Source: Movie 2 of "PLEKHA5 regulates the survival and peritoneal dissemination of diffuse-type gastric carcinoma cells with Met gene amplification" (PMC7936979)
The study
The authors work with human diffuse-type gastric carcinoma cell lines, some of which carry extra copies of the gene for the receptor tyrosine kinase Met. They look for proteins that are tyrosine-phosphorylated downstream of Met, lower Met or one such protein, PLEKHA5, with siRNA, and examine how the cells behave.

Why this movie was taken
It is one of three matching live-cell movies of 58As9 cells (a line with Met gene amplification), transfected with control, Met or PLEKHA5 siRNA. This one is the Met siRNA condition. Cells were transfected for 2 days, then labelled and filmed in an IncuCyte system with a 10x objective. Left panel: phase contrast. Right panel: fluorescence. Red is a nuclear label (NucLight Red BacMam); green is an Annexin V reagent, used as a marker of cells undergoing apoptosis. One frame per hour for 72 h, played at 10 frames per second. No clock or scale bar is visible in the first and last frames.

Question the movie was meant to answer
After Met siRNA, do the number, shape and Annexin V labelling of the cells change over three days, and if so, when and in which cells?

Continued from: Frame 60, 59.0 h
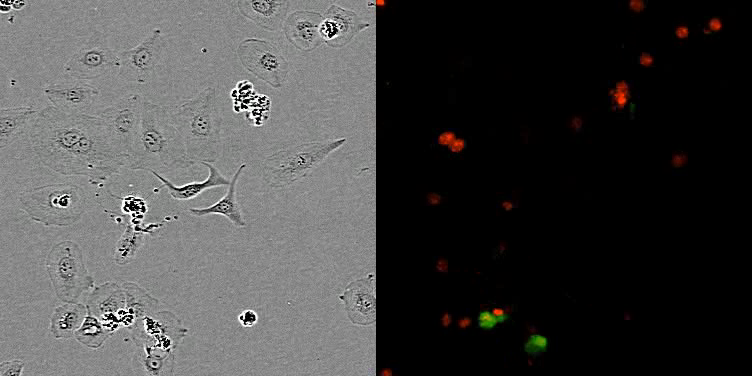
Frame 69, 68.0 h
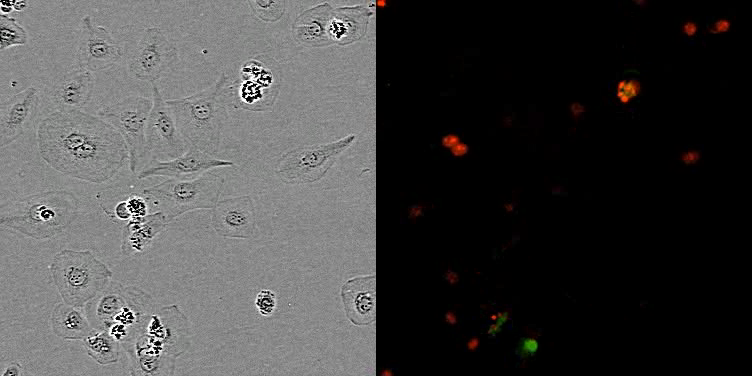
The upper central cell dies by apoptosis, settling the question at 59 h. Its lobes gather into a compact body by 61 h with patchy NucLight, and Annexin V rises sharply over that body at 63 h. Here phosphatidylserine becomes clearly detectable four hours after blebbing, longer than in earlier deaths. By 68 h the corpse sits over a spread neighbour whose nucleus remains distinct, so the neighbour is carrying it or has begun engulfing it.

Proliferation also continues: a cell beside the binucleate cell rounds with a probable metaphase plate at 63 h, forms two bodies at 64 h, and gives two flat daughters by 65 h.

The collapsed central cell stays compact beside a smooth blister, without Annexin V after twelve hours, but it is not recovering: its condensed nucleus loses about two-thirds of its NucLight between 59 and 68 h while bright nuclei elsewhere hold theirs. That suggests death with leakage or degradation rather than ordinary, Annexin V-positive apoptosis. Its beaded fragments lie strung onto the attached cell below, which may be taking them up. The chronic blebber's dense product stops drifting and spreads at 60 h, then turns granular and more compact while staying in place, so it has re-adhered. The 66 h phase image repeats an earlier time, so its apparent retractions are not evidence.

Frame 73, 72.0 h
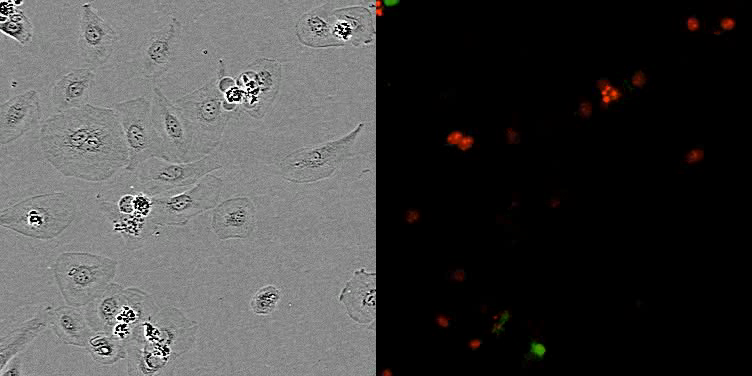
No division is visible in these last four hours, and most Met siRNA-treated cells remain spread and motile. The chronic blebber's dense product survives: it becomes angular by 70 h, then shortens but keeps a visible nuclear region. Its attached sister fares worse, drawing into a dark, granular cluster at 71–72 h beneath the collapsed central cell, without Annexin V.

The upper central corpse slides off its neighbour's intact nucleus, then loses almost all Annexin V between 71 and 72 h while NucLight fragments stay distinct and smooth blisters appear. Membrane breakup or engulfment could explain this. The collapsed central cell remains unlabelled after sixteen hours, yet its NucLight falls almost to background by 72 h, so it is probably dead without ever scoring as Annexin V-positive. Annexin V appears on a cluster at the upper-left edge, but it may have moved into view.

Over 72 h, these cells show sporadic, asynchronous apoptosis alongside repeated mitoses, some irregular, and one persistent binucleate cell; attached cells rise only from about twenty to just under thirty. The matching control siRNA field grows about fourfold with almost no Annexin V before 60 h, so Met siRNA accompanies slower expansion and more death, though one field per condition cannot prove the cause.

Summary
58As9 cells carry amplified MET [PMC8430696], so growth and survival signalling may depend on Met; siRNA stops new synthesis while existing receptor turns over. Knockdown is not measured here. Starting two days after transfection, roughly twenty mostly attached cells included three Annexin V-positive sites. Five cells in full view later became Annexin V-positive, at about 12, 17, 24, 43 and 63 h. Each contracted or blebbed first; Annexin V followed after about two hours in four, and four in the last. Condensed or fragmented NucLight in several supports apoptosis. Meanwhile cells kept dividing, with completed mitoses around 7, 13–17, 24, 46–56 and 64–65 h. Two early divisions failed: one left a binucleate cell at 7 h, the other a single large cell at 8 h. Blebbing often accompanied division and reversed, so it did not reliably predict death. That large cell collapsed at 56 h and lost nearly all NucLight by 72 h without Annexin V, probably a death the marker missed. Survivors crawled and flattened. Residual Met or other pathways could sustain them.

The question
This movie, with its control, answers partly. Attached cells rise from about twenty to just under thirty, with entry and exit at the edges confusing the count. The control siRNA field also starts near twenty but ends well above eighty. Met siRNA cells are mostly flat from the start and many broaden by 36 h, whereas control cells begin round or spindle-shaped and stay mixed. New Annexin V labelling is sporadic and confined to cells that had already contracted or blebbed: the lower-left cell at 17–18 h and NucLight-bright cell at 43–45 h are clearest. There is no synchronous wave. Control cells show almost none before about 60 h, then one cluster at the edge. Because old corpses lose label, simultaneous Annexin V-positive sites do not climb although deaths accumulate. Slower expansion and more death therefore accompany Met siRNA, but the three sites at 0 h predate filming, and one field per condition without knockdown measurements cannot establish cause.

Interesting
1. Corpses ride on or between living cells and lose Annexin V while compact remains persist, as at the upper central site (36–45 h, then 72 h). At the lower edge, dark remains sit in a smooth, round compartment on a spread cell around 58–64 h as the label contracts. Carrying is fairly certain, engulfment only possible. Confocal imaging with a membrane label and pH-sensitive corpse dye would test it.

2. The left-hand cell segregates its nuclei at 6 h, then becomes one cell again at 7 h and survives, very broad and binucleate, to 72 h. Failed cytokinesis is the likely origin. Broad binucleate cells also appear in the control movie, so this may be a habit of the line rather than an effect of Met loss. Membrane and histone reporters with counts per division in both conditions would test it.

3. One cell blebbed for about eleven hours from 36 h without Annexin V, then divided at 47–48 h into products that parted only at 55 h. One drifted, re-attached by 60 h and survived; the other, touched by the collapsed large cell's processes, ended as a granular cluster. Unstable adhesion or cortical contractility is likely, its cause unknown. Myosin or ROCK inhibition, caspase and adhesion reporters, and Met re-expression would separate possibilities.

